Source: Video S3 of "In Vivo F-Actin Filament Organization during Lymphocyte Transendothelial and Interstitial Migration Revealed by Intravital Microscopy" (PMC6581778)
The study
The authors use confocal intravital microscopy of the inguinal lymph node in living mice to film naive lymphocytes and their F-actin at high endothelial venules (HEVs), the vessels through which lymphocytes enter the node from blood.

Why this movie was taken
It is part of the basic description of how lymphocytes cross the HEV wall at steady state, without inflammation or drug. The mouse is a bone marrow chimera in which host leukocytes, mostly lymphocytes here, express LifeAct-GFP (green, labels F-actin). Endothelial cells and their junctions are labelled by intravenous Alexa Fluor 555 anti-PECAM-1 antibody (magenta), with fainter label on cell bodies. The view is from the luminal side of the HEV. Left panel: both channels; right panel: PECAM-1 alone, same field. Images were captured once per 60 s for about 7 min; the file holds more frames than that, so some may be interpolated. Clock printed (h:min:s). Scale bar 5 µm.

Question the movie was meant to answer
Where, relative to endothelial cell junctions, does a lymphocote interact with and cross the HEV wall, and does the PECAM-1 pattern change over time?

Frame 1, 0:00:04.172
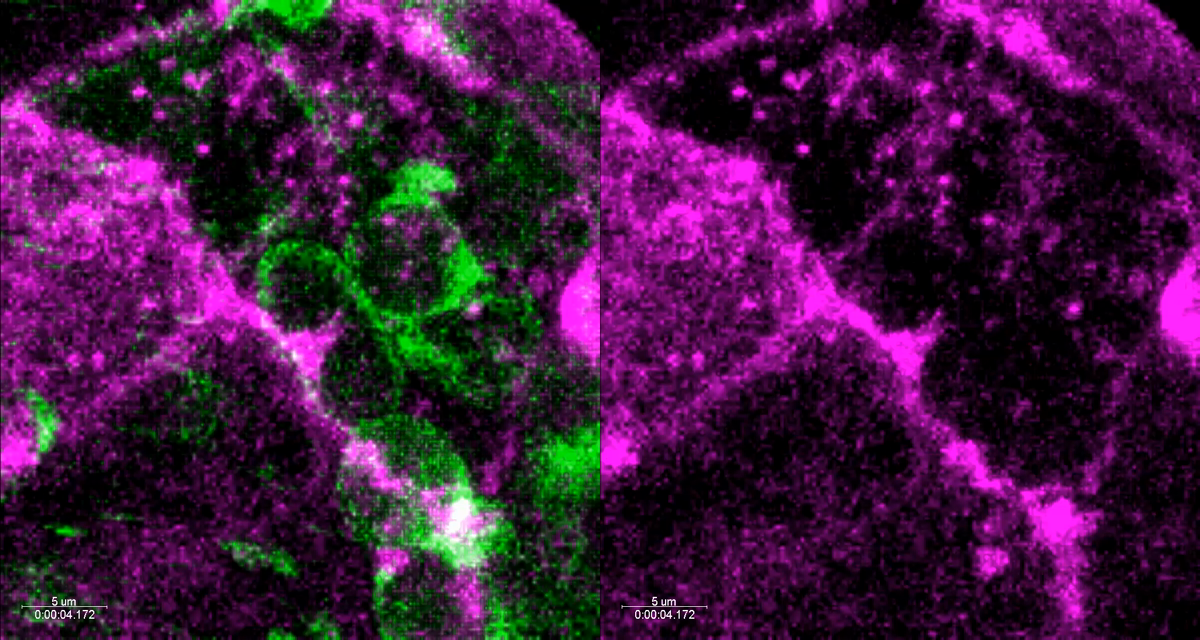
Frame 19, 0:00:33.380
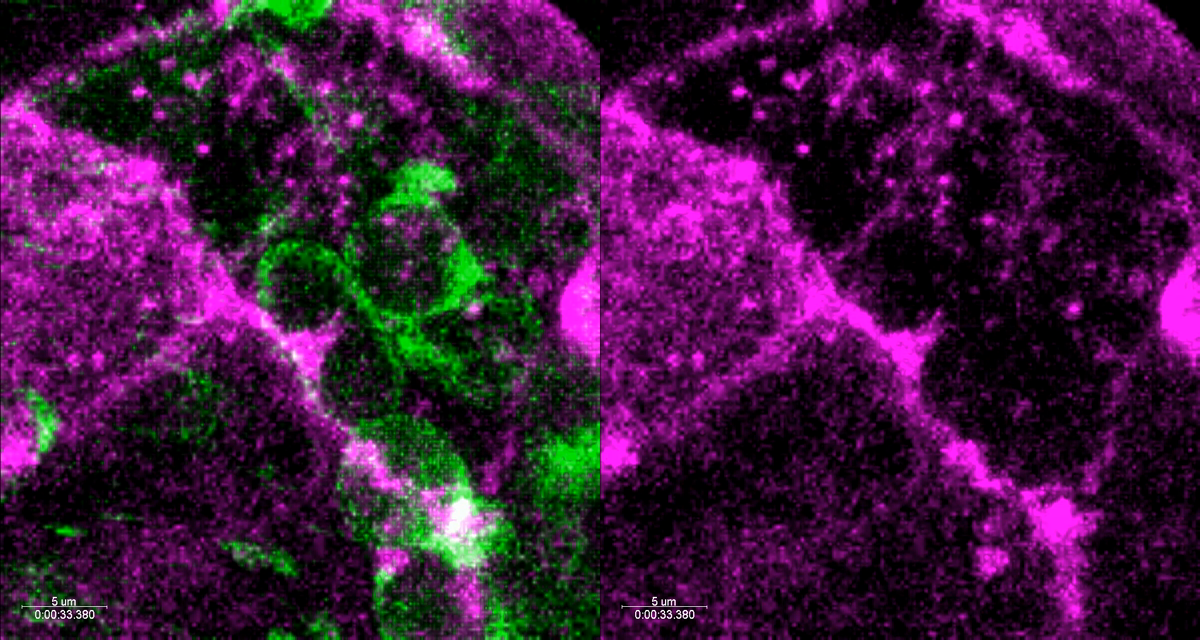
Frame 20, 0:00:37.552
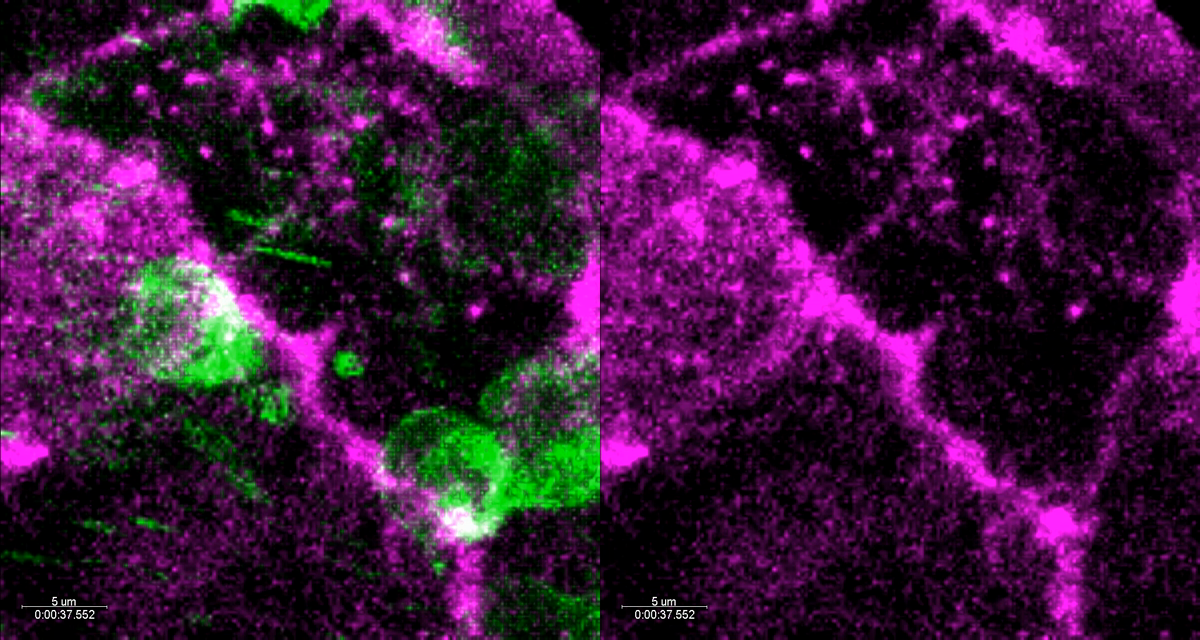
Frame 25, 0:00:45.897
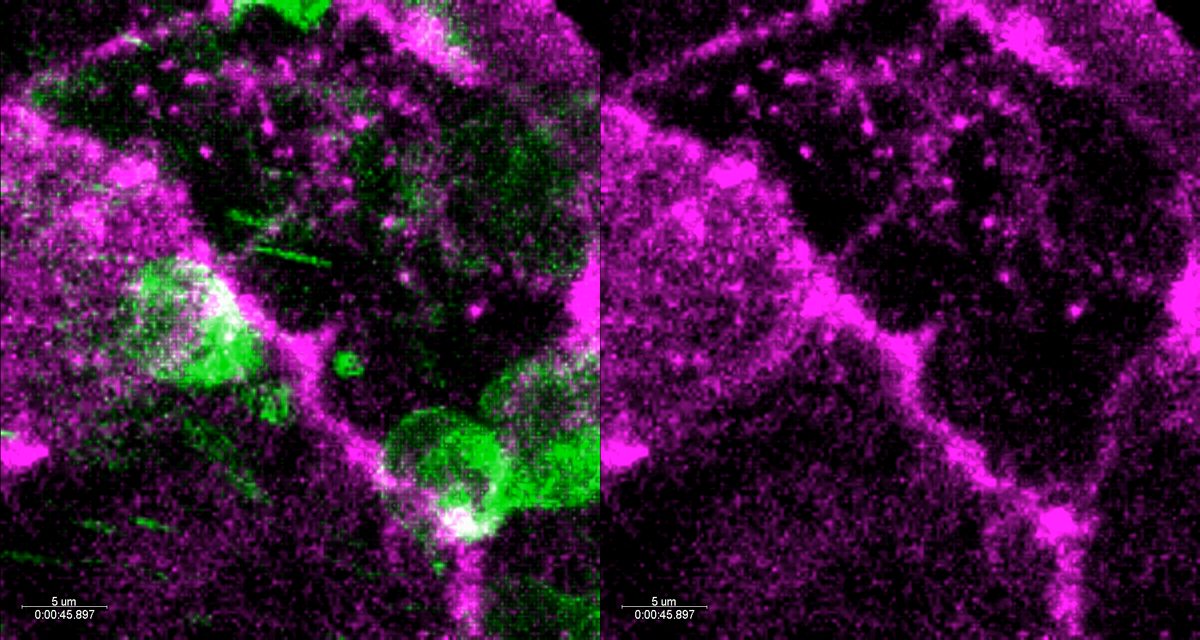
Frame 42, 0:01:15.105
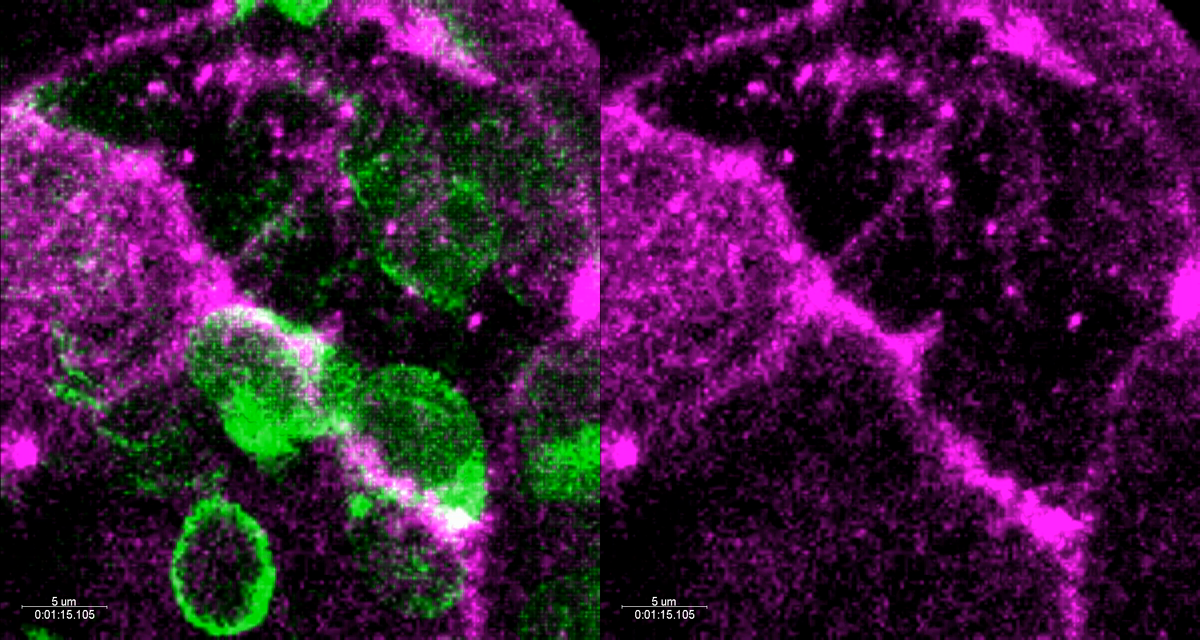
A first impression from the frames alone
The crossing site was marked by a spur before crossing, and a thicker spur remained afterwards. Seen: the spur is present in the first capture without a pore, persists when its first neighbours leave, and thins at 1:57. At 2:30 and 3:12 bright PECAM-1 beads sit on the pore rim where the spur was. A compact patch then forms and has a spur-like shape again by 6:53, broader than at the start. Inference: the spur could be a reusable junctional flap or the scar of an earlier crossing, with the pore opening at its base. If it is a scar, spurs would record recent traffic. Reported hot spots at HEVs make reuse plausible, but one event cannot show it.

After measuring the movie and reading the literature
Border spur outlasts a nearby cell crossing
In one filmed crossing, a small PECAM-1 spur on a lymph node vessel border lay beside the pore before and during crossing and was there again at the end; the border next to it, rather than the spur's tip, became thicker, and whether spurs mark crossing points was not shown.

First, what could not be tested: whether spurs attract or guide crossings needs an unbiased map of spurs and pores, and luminal height. Neither was available or run. The claim kept is about one event.

The movie has 12 distinct captures and little drift. In 1 of 1 crossing, a PECAM-1 spur was on the border beforehand, lay beside the pore, about 1.4 um from its centre, and was visible again at the end. Bright signal stays at the tip in 12 of 12 captures, but the projection is unclear in captures 7-8, so it may have persisted or re-formed.

The 'thicker spur' is partly right. The tip averages 1.06 um2 before and 1.10 um2 after. The base and adjoining border became broader: 2.8 um before, 3.7-4.5 um after closure and 3.1 um in the last two captures. Against a simple relaxing seam, a neighbouring stretch also widened, and site area was still about 23% above its start in the last capture while control spots dimmed. Overlap with a lymphocyte may add in captures 8-10.

Video S1 gives 14 arrowed pores. By eye, 3 of 14 lay at projections or a branch, and one hook opened twice; one knob had no visible pore in 33 of 33 captures. Brightness before opening was not above ordinary border (median percentile 32), a weak test because the knob scores only 72. Afterwards 7 of 14 brightened by 10% or more, 3 of 14 dimmed; of 4 brightened sites followed later, 2 declined and 2 did not. Two pairs of pores lay within 2 um, 0.37 expected, P=0.049, with the threshold set after looking.

Seen: a spur beside one pore, and broader border next to it after closure. Untested: cause, guidance, overlap of edges, or a trace of traffic. I favour a persistent border irregularity beside an ordinary pore (about 60%), with guidance (15%), a lasting trace (10%) and projection effects (15%) open.

The source paper shows this event in Figure 3 and says the junction fused back, with no spur or reuse mentioned. The nearest paper opened, PMC8437435, already reports PECAM-1-positive junctional protrusions as neutrophil exit hotspots in inflamed endothelium; PMC9715433 reports HEV hot spots without a mechanism. What remains new is a single steady-state HEV example without a shown role.

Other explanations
1) Junctional membrane protrusion that marks or guides the exit, about 15%. For: PECAM-1-positive projection into one cell, pore beside it; sites 3 and 8 in Video S1 reopen at one hook, and sites 3, 5, 8 score percentiles 93, 93, 72. Against: 11 of 14 pores elsewhere; height unmeasured; chance of a pore centre this close to one spur on a 20.5 um border is about 14% (inference); known JMPs are from inflamed endothelium.
2) Lasting trace of a crossing, about 10%. For: extra PECAM-1 area remains at the end, and Video S1 sites 7 and 9 stay bright in later captures. Against: only partial persistence, the tip did not grow, no new spur was seen in this 1 event, and the origin of the first spur is before the movie. Not excluded for longer times.
3) Projection or display effect, including PECAM-1 on or around the overlying lymphocyte in captures 8-10, about 15%. For: Z-projection, clipped display. Against: width excess remains in captures 11-12 when green signal at the base is low (35 and 38); controls dimmed and drift was small.

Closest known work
PMC8437435 (opened, passages), the nearest: PECAM-1-positive asymmetric junctional membrane protrusions are neutrophil exit hotspots. Same: PECAM-1 projection at a junction with a crossing beside it. Differs: inflamed endothelium, neutrophils, apical protrusions resolved in 3D. Left as new here: only one steady-state HEV example in a projection, without a shown role.
PMC9715433 (opened, passages): hot spots for T and B cells crossing HEV endothelium, mechanism not elucidated. Same: repeated sites in HEVs; differs: no junction structure.
PMC6581778 (source, opened): this pore and its closure.
PMC9827561 and PMC11294460 (not opened, abstracts): ICAM-1 heterogeneity sets hotspots; multicellular junctions are preferred by dendritic cells in lymphatics.

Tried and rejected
Tip thickening: not found on average. Drift as cause: rejected. Spur held only by its first two neighbour cells: rejected, it remains in captures 2-3. Brightness predicts pores: not found in 14 pores, weak positive control. General post-closure thickening: not upheld (7 of 14). General relaxation: not upheld (2 of 4). Confined to opened segment: not upheld (3.5-6.2 um also widened). The dark-blob finder picks up dark cell bodies, so only the junction blobs of captures 5-6 were used. Not run: an unbiased, blinded map of all spurs against crossings; only about 22 min of steady zoom and projected data are available.

